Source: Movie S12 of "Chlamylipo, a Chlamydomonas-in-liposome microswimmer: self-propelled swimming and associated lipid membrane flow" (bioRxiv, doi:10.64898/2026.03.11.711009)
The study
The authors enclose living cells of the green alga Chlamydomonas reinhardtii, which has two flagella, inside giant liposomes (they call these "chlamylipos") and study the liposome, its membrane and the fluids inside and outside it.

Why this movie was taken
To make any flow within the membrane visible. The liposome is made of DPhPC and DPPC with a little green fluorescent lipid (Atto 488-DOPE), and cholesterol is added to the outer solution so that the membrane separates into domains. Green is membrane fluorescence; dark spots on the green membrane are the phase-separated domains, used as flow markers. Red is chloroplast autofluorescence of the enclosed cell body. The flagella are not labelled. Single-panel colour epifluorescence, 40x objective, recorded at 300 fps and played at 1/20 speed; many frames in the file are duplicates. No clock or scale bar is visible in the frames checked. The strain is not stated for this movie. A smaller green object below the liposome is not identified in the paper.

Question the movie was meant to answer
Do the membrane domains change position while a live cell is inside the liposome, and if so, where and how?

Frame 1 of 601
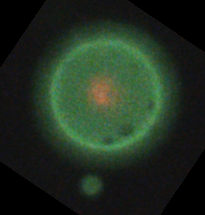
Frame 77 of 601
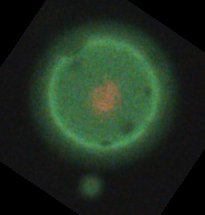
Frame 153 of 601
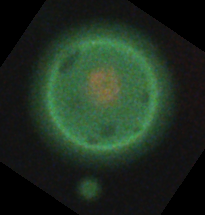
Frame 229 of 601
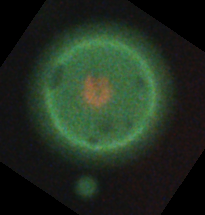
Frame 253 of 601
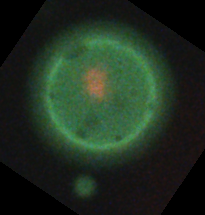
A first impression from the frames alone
Membrane rocks at twice the roll frequency of the cell, phase-locked to its orientation. Seen: four plastid views recur about every 135 frames: broad and dim (18, 155, 285, 419, 549), elongated (52, 189, 326, 463, 601), notched (86, 223, 343 to 361, 495), and elongated again (121 to 138, 258, 395, 515 to 532). The measured clockwise-to-anticlockwise membrane reversals fall near the elongated views. Inference: the flow of a two-flagella stroke has twofold symmetry about the body axis, so rolling turns steady beating into an alternating membrane flow. Beating alone would not give reversals every dozen or so strokes.

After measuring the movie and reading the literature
Membrane sways twice per turn of enclosed alga
In two of two films with membrane markers, spots on a lipid bubble swing back and forth twice for each turn of the two-flagella alga inside; the source paper already reports this and puts it down to the flagella passing each patch of membrane twice per turn.

What is missing comes first. No one-flagellum cell was filmed and flagella are unlabelled in the domain movies, so the flagellar cause cannot be tested here. What can be tested is timing and flow pattern, in two liposomes.

In both, the membrane sways twice per roll of the cell. In S12 the cell centroid circles once per about 133 file frames, plastid views alternate unequally at 67, and domains reverse with a 67-frame period, with almost nothing at 134 (R2 0.58 against 0.04). In S13, a swimming liposome, domain flow has a 63-68-frame period and cell orientation 129-132. Beads in S8 suggest the same, but over fewer than three orbits and with uncorrelated left and right flow.

In S12, 8 of 8 elongated plastid views are followed within 5 frames by a clockwise-to-anticlockwise reversal (mean 2.5, SD 1.5). The opposite reversals are loose (SD 7.7). A phase-locking statistic did not beat its surrogate null, which has little power for two narrow-band signals.

'Rocking' is too strong a word. Peak axial velocity passes steadily across the visible face at near-constant strength, where a rock about one axis would leave a still centre. A travelling twofold pattern beats that rock in 9 of 9 half-roll blocks in S12 and 9 of 10 in S13. The four-vortex form itself is favoured in S12 (63% of variance, against 51% for any-axis rigid motion and 49% for a one-lobed wave). It is not separated from those rivals in S13, where it loses to the one-lobed wave for one choice of axis. The measured phase gradient in S12 (34 frames per 120 degrees) also falls between one-lobed (22) and twofold (45) predictions. Some wobble may be mixed in.

The likely explanation is still the reader's: two flagella drive backward flow in one plane, with forward return flow in the perpendicular plane, repeating each half roll. Orbit alone is unlikely, since the membrane hardly moves at the orbit period. Stirring by the rolling cell body is not excluded. Cell-free liposomes keep still domains (Fig. S5); the paralysed mutant in S1 is still but has no domains.

None of this is new. The paper gives the 2.2 Hz roll, 4 Hz membrane motion, four vortices (Fig. 5) and the sentence that the flagellar surface passes over the membrane twice per rotation; its published version repeats them (PMC13333194). Only the direct timing against plastid view, in one cell, was not found plotted, and it follows from the authors' model. Low interest.

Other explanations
1) Whole-liposome rigid motion. One-axis rock: rejected in 9 of 9 (S12) and 9 of 10 (S13) blocks. Any-axis wobble: not excluded; worse in S12 (0.51 v 0.63, twice the parameters) but close in S13. As main cause: 6%; a part contribution is quite possible.
2) Cell orbit or precession drags the membrane. For: a clear orbit, and the authors mention precession. Against: orbit is once per roll, where flow R2 is 0.01-0.04. 3%.
3) The elongated plastid/cell body rolling inside stirs the fluid twice per roll. For: same twofold timing. Against: body size and Fig. 4-5 flow directions favour flagella. S12 alone cannot separate it; untested. 3%.
4) Artefact (drift, splice, bleaching). Against: no splice jump in 300 steps; analysis in liposome-centred frame; repeats in S13. Under 1%.

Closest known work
Nearest: PMC13333194 (passages opened), the published version of the source paper; same 2.2 Hz roll, 4 Hz membrane motion, explanation and four vortices. Left over here: timing of reversals against plastid view in one cell. PMC12931262 (passages opened): a spinning magnetic particle drives vortex-like membrane flow in vesicles, local flow not rigid rotation; one force, no twofold roll. PMC7617974 (passages opened): Chlamydomonas rolls at 1-2 Hz from a non-planar beat; no membrane. Seen in search only: PMC9407364 (E. coli in vesicles), PMC12053360 (one-flagellum uni1 rotation).

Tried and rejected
Phase-locking value 0.92 between membrane and cell width is NOT significant against phase-randomised surrogates (95th percentile 0.956, p 0.75): both signals are narrow-band at the same frequency, so this null has little power, but it gives no support. Evidence rests on equal cycle counts and small scatter at elongated views. I first took opposite left/right motion for rigid rocking or a conflict with four vortices; the longitude test showed a travelling pattern. Adding higher l terms to m=2 did not help (0.60 to 0.59). Some whole-disc averages gave 61.6-63.5 frames, and whole-disc vx had a 248-frame second peak. First S8/S5 run failed, redone.

